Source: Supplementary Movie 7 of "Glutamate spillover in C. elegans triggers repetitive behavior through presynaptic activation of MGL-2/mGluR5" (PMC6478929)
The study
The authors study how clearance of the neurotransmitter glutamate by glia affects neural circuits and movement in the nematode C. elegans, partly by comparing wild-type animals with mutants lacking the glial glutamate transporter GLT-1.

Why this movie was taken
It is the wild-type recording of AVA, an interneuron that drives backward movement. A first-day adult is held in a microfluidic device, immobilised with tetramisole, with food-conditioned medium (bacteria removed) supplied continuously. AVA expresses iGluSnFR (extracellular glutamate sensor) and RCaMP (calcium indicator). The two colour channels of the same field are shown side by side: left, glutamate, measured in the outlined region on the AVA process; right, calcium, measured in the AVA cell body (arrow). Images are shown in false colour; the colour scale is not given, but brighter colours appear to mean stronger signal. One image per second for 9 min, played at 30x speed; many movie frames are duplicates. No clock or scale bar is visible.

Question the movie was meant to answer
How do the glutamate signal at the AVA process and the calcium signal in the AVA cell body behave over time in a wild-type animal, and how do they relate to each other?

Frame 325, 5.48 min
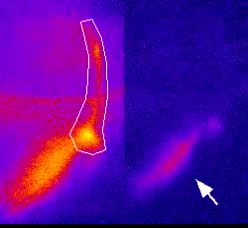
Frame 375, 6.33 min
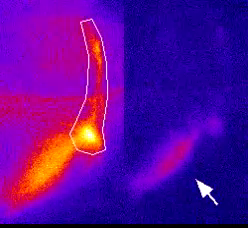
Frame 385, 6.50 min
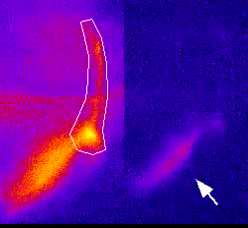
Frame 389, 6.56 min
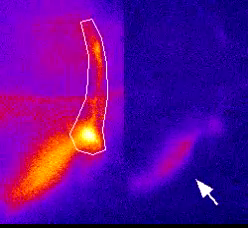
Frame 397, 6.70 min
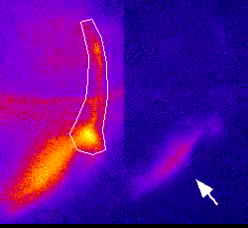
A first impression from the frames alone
Glutamate pauses recur roughly every 10-18 s, deepen with time, and the episode ends on the next one due. The dips noted at about 4.80, 5.00, 5.26, 5.48, 5.77, 5.94, 6.20, 6.50, 6.70, 7.00 and 7.27 min are spaced about 10-18 s apart, with a mean near 15 s. Early dips are shallow and barely mark calcium. From 5.48 min several remove most of the glutamate elevation and calcium follows. The last loss at 7.27 min arrives at the usual interval, about 16 s after the previous dip, but does not recover. This suggests a slow cycle in the presynaptic network (fatigue and recovery, or alternating excitation and inhibition) running throughout the active state. Switching off could then be a cycle that fails to restart, rather than a separate stop signal. The timings come from the notes and the contact sheets show only some of the dips. The rhythm is an inference from about eleven events in one animal. A slow mechanical cycle or a background oscillation is also possible.

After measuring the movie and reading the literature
Brief, repeated glutamate dropouts during AVA activity
In one normal worm, the glutamate signal at a backward-movement neuron stayed high for almost three minutes but dropped briefly ten times, roughly every 15 seconds, and then fell once more without recovering; whether this is a true rhythm is not shown.

The rhythm rests on one episode in one animal. The other wild-type trace available, Fig. 4a, has four glutamate dips but uneven spacing (CV 0.50, read by eye), and the wild-type heat map, Supplementary Fig. 5a, could not be opened. No test here reaches the presynaptic neurons.

What is seen is solid. AVA is silent for about 4.5 min, then active for about 2.7 min. All 11 of the reader's times match falls in the glutamate trace: ten recover and the last ends the episode. They are 5-16 grey units deep against noise of about 0.5. Base, shaft and distal spot fall together, and calcium follows by 1-2 s.

Movement and focus were checked. The image does not shift and the soma edge is equally sharp. The process looks wider during dips, which could suggest defocus, but dim quiet frames are as wide, and the lost light does not reappear beside the process. Its pattern matches that of the episode's onset and end (r 0.91, 0.94). Background dips are in proportion to the process and fit scattered light. A sensor effect other than glutamate cannot be ruled out.

The spacing of the listed events, 14.8 s on average with CV 0.20, is more even than memoryless chance. A random process with a 9 s refractory time does nearly as well (p=0.054; 0.093 without the final fall). Counting three shallow sub-dips raises CV to 0.36-0.38, which 5 s of refractoriness explains. This is spacing with recovery, not a demonstrated clock.

Deepening is a step: the first three dips remove 33-47% of the elevation and the next seven 56-86%, with no depth trend among those seven (rho 0.00). Calcium loss follows dip duration (rho 0.94). Simple fatigue was tested and not supported.

The final fall has the form and first level of a deep dip. One ending cannot separate a failed restart from a stop signal, and a random ending would look "due" 44% of the time.

The glt-1 movie shows slower full cycles of about 36 s. The source paper plots dips in Fig. 4a; the passages read do not discuss them, and its frequency analysis used calcium. Kaplan 2020 describes nested faster rhythms in immobilised worms, in motor neurons during forward states. New here are the measured dropouts; cause and rhythm remain untested. Glutamate traces from the other wild-type animals are the deciding test.

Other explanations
1. Random dropouts with a refractory time: not excluded; about 9 s suffices for listed events, 5 s if sub-dips count. 60%; it is the no-clock form of the preferred reading.
2. Mechanical or focus cycle: 3%. Wider process profile in dips is for it; against it are no shift, unchanged soma edge, no redistributed light and match to onset/end pattern, calcium lag.
3. Lamp or background oscillation: 2%. Background dips (r 0.84) but in proportion to the process, and the soma loses only 13% of its onset step against 42%.
4. Codec: excluded; keyframes every 22 frames.
5. Sensor reporting pH or other change instead of glutamate: 8%, not testable here; glutamate signal leads calcium.
6. Separate stop signal: not excluded.
7. Simple fatigue and recovery: came out against; preceding on-phase does not predict depth (rho 0.12, p=0.77), nor depth the next on-phase (p=0.17).

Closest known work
Nearest: PMC6478929 (source, opened in part). Same preparation; Fig. 4a already plots glutamate dips in a wild-type episode, and glt-1 shows glutamate/AVA oscillations at ~25 s. Left as new: timing, depth, spatial extent and calcium effect of dropouts within a wild-type up state, in one animal.
PMC7014571 (Kaplan 2020, opened in part): faster motor-neuron rhythms nested in slow command states of immobilised worms; differs: SMD and DB01/02 calcium, analysed within forward states, no glutamate onto AVA.
PMC8570696 (passages read): depolarised RIM lengthens reversals via glutamate and tyramine, a candidate source; no iGluSnFR trace of this kind in passages read.
PMC5780044 (passages read): A-motor neurons oscillate in reversal, downstream of AVA.
Eight searches returned no report of periodic glutamate dropouts in a wild-type AVA up state (titles and abstracts only).

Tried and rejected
Motion, focus, background and codec as causes: rejected. Fatigue: tested, not found. Progressive deepening: not seen within the last seven dips for depth (rho 0.00). "Due" ending: no evidential value. Lower detection threshold: weakens regularity and all trends. Dips inside glt-1 up states: residuals mostly within 0.2 of a step, a few 0.35-0.40; low contrast makes this weak. Supplementary Fig. 5: not viewable. One script failed and was rerun.

